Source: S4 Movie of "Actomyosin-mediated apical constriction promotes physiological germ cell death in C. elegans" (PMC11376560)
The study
The authors examine germ cell size, the actomyosin network and physiological germ cell death in the syncytial gonad of adult C. elegans hermaphrodites, and test the roles of RAS/MAPK and RHO/ROCK signalling.

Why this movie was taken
It is one of the laser-cutting experiments used to probe cortical tension, here in an mpk-1b(lf) mutant, which lacks the germline isoform of the MAP kinase MPK-1; S3 Movie is the wild-type counterpart. The living 1-day-old adult (66-68 h after L1 arrest) is mounted on an agarose pad. The single grey channel is NMY-2::GFP (nonmuscle myosin), viewed at the apical surface of the germ cells; it outlines the rachis bridges, the openings that connect each germ cell to the shared cytoplasmic core. A 1 s pulse of a 355 nm laser makes a point incision on the apical membrane between rachis bridges, after 2 frames; the cut site is not marked in the frames shown. 62 frames, 0.75 s apart, 0 to 45.75 s (clock printed). Scale bar probably 5 µm (as in the matching figure; not stated for the movie).

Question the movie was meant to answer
Does the myosin-labelled apical surface around the cut change or move after the incision, and if so how fast and how far?

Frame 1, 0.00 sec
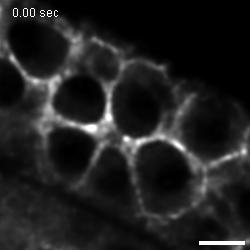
In this syncytial gonad, each germ cell stays open to a shared cytoplasmic core, the rachis, through a rachis bridge. Nonmuscle myosin NMY-2 and actin line these openings and the apical membrane between them. Known from other work, this actomyosin sheet pulls in its own plane, which tends to close the openings, and perpendicular to it, drawing the germ cell membranes toward the core. Membrane tension opposes it, and blocking actin assembly or myosin activation makes the germ cell membranes collapse (PMC6224597). Because neighbouring bridges share this apical cortex, a pull in one place should be passed to the next.

This germline lacks MPK-1B, the germline MAP kinase isoform, so the experiment asks how much tension its cortex carries. The laser will cut the apical membrane between bridges: a cortex under tension should spring away from the cut, at an initial speed that reflects tension relative to viscous drag, whereas a slack one should barely move.

Before the cut, the network is intact. NMY-2::GFP forms continuous rims around dark, myosin-poor openings, most roughly 5-8 µm across if the bar is 5 µm, with two smaller. Several openings hold an off-centre, darker round area, probably the cell's nucleus. Myosin is uneven, densest in narrow partitions and at junctions where several bridges meet, perhaps because contractile filaments concentrate there. The smooth, rounded rims are compatible with tension, but shape and myosin abundance alone cannot measure it.

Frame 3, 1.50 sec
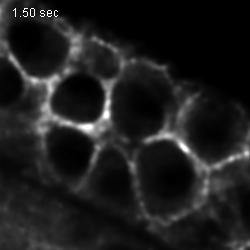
The cut has released tension, and the apical cortex is springing away from it. This mutant cortex is therefore not slack, even without MPK-1B. The network was still at 0.75 sec, but one frame later the myosin-rich junction where three bridges meet is severed, leaving a dark gap about 2 µm wide if the bar is 5 µm.

Missing NMY-2::GFP alone could be bleaching or ablation, but the surrounding cortex has also moved. Myosin-rich partitions on either side shift roughly 0.3-0.6 µm in opposite directions, the junction below retracts away from the cut, and the far rim of the lower bridge moves outward too, probably pulled by intact cortex beyond it. The bridge above widens. Displacement fades with distance, and the farthest bridges barely move (under 0.2 µm), as expected if the shared cortex passes force from bridge to bridge against drag.

Partition speed is at least about 0.5-0.8 µm/s by the printed clock, though the 1 s pulse makes the true delay uncertain. Whether this tension differs from normal requires the wild-type movie.

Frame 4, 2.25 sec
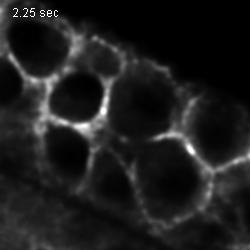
The cortex is still recoiling, and the cut is growing into a larger break in the shared network. On the side with the long myosin-rich partition, the severed end and bright segment retreat another 0.7-0.8 µm (if the bar is 5 µm), about 1 µm/s, with no slowing yet. The junction below retreats fastest, by about 1 µm in this one frame interval, while the partition opposite moves only about 0.5 µm.

These diverging motions rule out simple drift. The uneven recoil could reflect stiffer or better anchored cortex on one side.

The upper bridge widens by roughly 1 µm, while the bridge beside it shifts with little change in shape. The arm that joined the lower junction to the severed partition is now a faint stub, leaving both rims open in the myosin signal. A small NMY-2 remnant near the cut hardly moves, probably because it has lost its load-bearing connections.

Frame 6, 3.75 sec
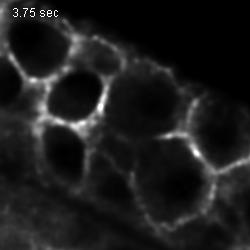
The cortex is still retracting, but the recoil is now slowing, as expected when released tension dissipates against viscous drag and the surrounding network takes up the load. The bright segment of the long partition retreats another 0.6-0.7 µm over 1.5 s (if the bar is 5 µm), so its speed has dropped from about 1 µm/s to roughly 0.4-0.5 µm/s, with the second half slower than the first. The partition opposite moves about 0.5 µm and slows too.

The free arm is mostly carried along, its tip moving about as far as the bright segment. The next intact junction beyond moves less, about 0.4 µm, so the NMY-2-rich stretch between them shortens by roughly a tenth. Elastic recoil, active myosin contraction or both could do this.

The lower stub retreats and dims, the thin arm leading to it fades, and the remnant near the cut has become a faint band. Disassembly, bleaching or loss of focus could explain that fading. No NMY-2 has visibly gathered at the cut edge, so there is no sign of repair yet.

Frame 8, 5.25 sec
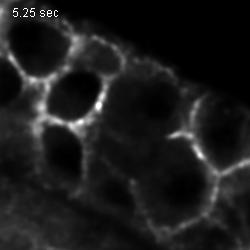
The cortex is still recoiling but the partitions have slowed further, so much of the stored tension is probably spent and the intact network now carries the remaining load. The bright segment of the long partition retreats only about 0.4-0.5 µm over 1.5 s (scale assumed as before), near 0.3 µm/s, and the partition opposite about 0.3 µm. The severed junction below is the exception, still drawing away by about 0.7 µm.

The next intact junction moves almost as far as the bright segment, so the stretch between them is no longer clearly shortening. The displacement has reached further into the network.

The free arm now behaves differently: its tip retreats about twice as far as its base, and the arm shortens by roughly a fifth and curves, as an unloaded bundle might. Contraction could contribute, but its faint tip may simply be losing NMY-2 or focus. The lower stub has shrunk to a spot at its junction, which may exaggerate that junction's movement, while the thin arm there fades. No NMY-2 gathers at the cut edge yet, and the broken rims remain open.

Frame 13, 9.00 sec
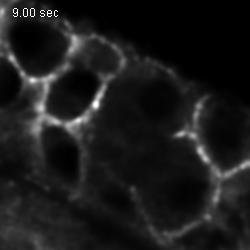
The cortex is settling toward a new force balance: most of the stored tension has been spent, and the intact network carries what remains. The bright segment of the long partition retreats only about 0.4-0.6 µm over 3.75 s (scale assumed as before), averaging 0.10-0.16 µm/s, roughly half its previous speed or less. The partition opposite moves about 0.3 µm. Both creep rather than snap back, and most of this motion comes early in the interval.

The junction below is still moving away by about 0.7 µm, and the lower bridge's far rim also shifts outward. The intact bridge beside the opposite partition narrows slightly, and its nearest rim straightens, probably because its own cortex pulls against less resistance on the cut side.

The free arm shortens by another tenth or so, compatible with unloaded shortening or loss of NMY-2 at its tip. The thin arm below has nearly vanished. No NMY-2 builds up at the cut edge, so closure has not visibly begun.

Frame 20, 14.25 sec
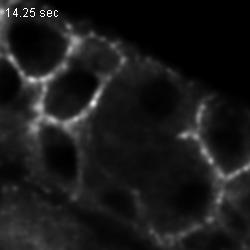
The cut cortex has passed from recoil into slow creep: it is still giving way, but near a force balance. The bright segment of the long partition and the intact junction beyond it both retreat roughly 0.5 µm over 5.25 s (scale assumed as before), about 0.1 µm/s and only a little slower than before. Because they move together, this side is now being displaced almost as a unit. The partition opposite moves about 0.3 µm the other way, so the break widens by only about 5%. Slow remodelling of a viscoelastic network, or sustained myosin pull in the intact cortex, could drive this creep.

The free arm moves with its base and keeps nearly the same length, so its earlier shortening has largely stopped.

The lower bridge's rim becomes fainter and patchy, with a gap in its side arm, perhaps through NMY-2 loss, bleaching or a focus change. NMY-2 still does not gather at the cut edge, and the opening shows no closure.

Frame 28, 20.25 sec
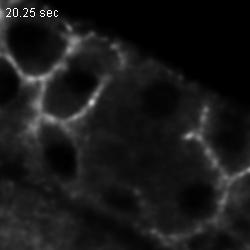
The cut cortex is still creeping, but now mainly on one side. The bright segment of the long partition and the intact junction beyond it again retreat together, by about 0.4 µm over 6 s (scale assumed as before), near 0.07 µm/s. That is only slightly slower than before, which favours sustained pull or slow remodelling over leftover elastic recoil. The partition opposite moves only about 0.2 µm, nearly all of it shared with the intact bridges behind it, and the lower bridge's far rim barely shifts, so these sides are closer to balance.

The round dark area next to the retreating junction travels with it by the same amount, probably a nucleus excluding cytoplasmic NMY-2 and carried by the moving cell.

The rim joining the opposite bridge to its smaller neighbour loses NMY-2 signal and shows a gap late in the interval. Because that bridge's interior turns hazy and other rims fade too, focus change or bleaching is more likely than a new break. NMY-2 has still not gathered at the cut edge, so closure has not visibly begun.

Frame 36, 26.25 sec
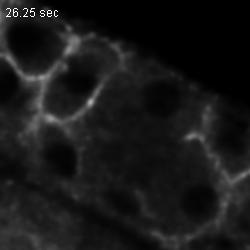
The cut cortex is now close to a standstill: a little slow creep remains, with no return toward the cut. The hooked, severed end of the long partition shifts only about 0.2 µm further away over 6 s (scale assumed as before), around 0.04 µm/s, roughly half its previous speed. The intact junction beyond it moves slightly more, nearly 0.3 µm, so that side may no longer move strictly as a unit, perhaps because cortex farther out is still pulling. The partition opposite moves only about 0.1 µm, little more than the bridges behind it, so the load is nearly balanced there.

The gap in that opposite bridge's rim fills in again with a thin line of NMY-2, supporting my earlier preference for a focus change over a new break. The free upper arm and long partition blur and dim, through focus shift, bleaching or myosin loss.

NMY-2 still does not gather along the cut edge, and the severed rims stay apart, so about 25 s after the cut there is no visible closure.

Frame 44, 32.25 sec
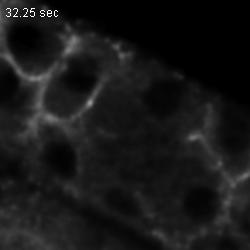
The cut cortex has nearly stopped moving, and what remains is slow creep, mostly on one side. The hooked, severed end of the long partition and the intact junction beyond it both shift about 0.2 µm further from the cut over 6 s (scale assumed as before), near 0.03 µm/s, so this side again moves roughly as a unit. The partition opposite shifts by only about 0.1 µm, as judged by its bright NMY-2 spot, so intact cortex there probably almost balances the load. A weak residual pull or slow network remodelling could sustain the creep.

NMY-2 fades on the lower bridge's far rim and on the outer rim of the opposite bridge, but intact rims away from the cut dim too, so bleaching or a focus change is likelier than new breakage.

A faint NMY-2 streak shows within the opening near the opposite bridge. It is too weak and isolated to call repair, and the severed rims are not drawing together.

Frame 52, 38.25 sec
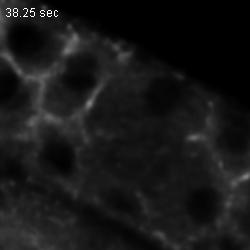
The cut cortex is close to standstill: retraction has almost stopped on both sides, and nothing is drawing closed. The severed end of the long partition and the intact junction beyond it shift only about 0.1 µm outward over 6 s, and the bright NMY-2 spot opposite stays within 0.05 µm of its place. This is the slowest interval so far, about 0.02 µm/s, so the remaining network nearly balances its load.

The main change is local. A thin NMY-2 strand emerges from about 34 s, first as a faint line ending in a spot, and becomes clear by 37.5 s, running from the opposite bridge's rim, just below the bright spot, past the smaller bridge beneath it. That rim now looks more angular, with a three-way junction where it curved smoothly before. Myosin could be assembling along a new line of pull, but a slightly different focal plane crossing a membrane between cells is at least as likely, because the bridge's lower rim and the long partition fade meanwhile. The strand does not span the break, so it is not evidence of repair.

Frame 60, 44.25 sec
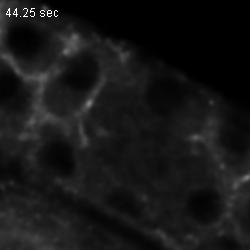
The cut cortex is still creeping slightly apart, with no closure about 43 s after the cut. The severed end of the long partition, its remaining beads and the intact junction beyond all shift 0.2-0.25 µm outward over 6 s, about 0.04 µm/s, while the bright NMY-2 spot opposite moves by less than 0.1 µm the other way. A weak pull therefore probably persists on the long-partition side, although tilt of the surface through focus could add to the shift. Summed over my notes, that side has retreated about 4.5 µm (scale assumed as before), half of it by about 5 s. That it stays back fits lasting loss of the load-bearing connection, not a stretch that later recovers.

The thin strand below the opposite bridge persists and sharpens without extending across the break, so it is a real structure but still not repair. The long partition blurs, and the hazy interior of the opposite bridge holds an off-centre round dark area, probably a nucleus. Both favour a focal plane inside the cells, with the strand a membrane between them. Slight NMY-2 build-up at the apical surface could therefore be missed.

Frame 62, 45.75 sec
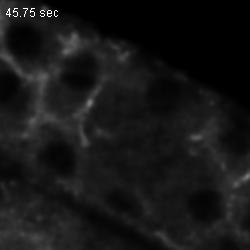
The cut cortex does not visibly change over the last 1.5 s, about 44 s after the incision; any remaining creep is too slow to resolve over so short a time. The severed end of the long partition and the bright NMY-2 spot opposite stay apart, and the thin strand beneath the opposite bridge is unchanged. No NMY-2 gathers around the break, although slight build-up at the surface could be out of focus.

Overall, this cortex recoiled at up to about 1 µm/s (scale assumed as before), slowed within several seconds, then crept outward at a falling rate, still a few hundredths of a µm/s near the end, without returning. Wild-type cuts in other work recoiled at about 1.1 µm/s, and at less than half that after NMY-2 depletion (PMC6224597), so this mutant clearly retains cortical tension in the animal seen here. A viscoelastic network with continuing myosin pull would probably behave this way, but one cut cannot separate tension from drag, and whether MPK-1B raises or lowers tension needs matched wild-type cuts.

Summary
Germ cells in this syncytial gonad open through rachis bridges into a shared core. NMY-2-rich apical cortex lines the bridges and links neighbours, so they bear load together. Cutting the myosin-rich junction where three bridges met exposed that load. The network was intact at 0-0.75 s; by 1.50 s the junction was broken and cortex was retracting on all sides. Retraction of the long partition reached about 1 µm/s near 2.25 s, fell to about 0.3 µm/s by 5.25 s, and became creep of about 0.1 µm/s by 9-14 s. The creep kept slowing, to 0.02-0.04 µm/s after about 30 s, but did not fully stop, and the severed rims never came back together. Fast recoil then creep fits a viscoelastic network under tension, with continuing myosin pull or remodelling probably driving the late phase. No NMY-2 visibly gathered at the break by 45.75 s, although dimming and a probable focal change weaken that negative.

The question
Yes: the apical cortex moves away from the cut, so it is under tension in this *mpk-1b(lf)* animal. The movie shows this clearly (0.75 against 1.50 s, then 2.25-5.25 s), while tissue outside the gonad stays put. How fast and far is answered approximately. Peak speed is about 1 µm/s, similar to wild-type cuts in other work (about 1.1 µm/s; 0.5 µm/s after NMY-2 depletion, PMC6224597), although marker and cut differ. The bright part of the long partition retreats about 4.5 µm, roughly two-fifths of it by 3.75 s and half by 5.25 s; the bright spot opposite retreats about 2.5 µm, so the two end about 7 µm farther apart than before the cut. There is a near-plateau, not a complete stop, after about 32 s. Distances assume a 5 µm bar, and the 1 s pulse with 0.75 s sampling blurs initial speed. In the wild-type recording (S3) the cut also opens a hole that grows fast, slows within about 10 s and stays open, but neighbouring bridges separate only by about 11-24% of their spacing, against roughly 55% here between the opposite spot and the next intact junction. That hints at a larger response in the mutant, but these are single cuts in differently built networks, with no scale bar in S3. Whether losing MPK-1B changes tension is not answered.

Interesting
1. The long-partition side retreats nearly twice as far as the side opposite, and the junction below also travels about 4 µm. Cortical tension or anchoring may differ locally, or the cut may have been off-centre. The asymmetry is fairly certain, its cause is not. Repeated cuts at mapped positions, with NMY-2 density measured beforehand, would test this.

2. Round dark areas, probably nuclei, are dimly visible inside openings before the cut. By 9 s those of the upper and lower cells lie around one continuous hazy region, as the NMY-2 partition between them has torn away, and they move with the retreating cortex. The cells may now share cytoplasm more broadly, or membranes poor in NMY-2 may still separate them. I cannot choose between these. Membrane and histone markers in z-stacks would decide.

3. The break shows no visible myosin ring or closure within about 44 s. The wild-type hole also stays open this long, so failure to close here is not evidence of a mutant defect. Repair may be slower: NMY-2 in this cortex exchanges with a half-time of about 100 s in other work (PMC6224597). Confidence is fairly high that closure is absent, low for myosin recruitment. Longer z-stack imaging with an actin reporter, in wild type and mutant, would test this.

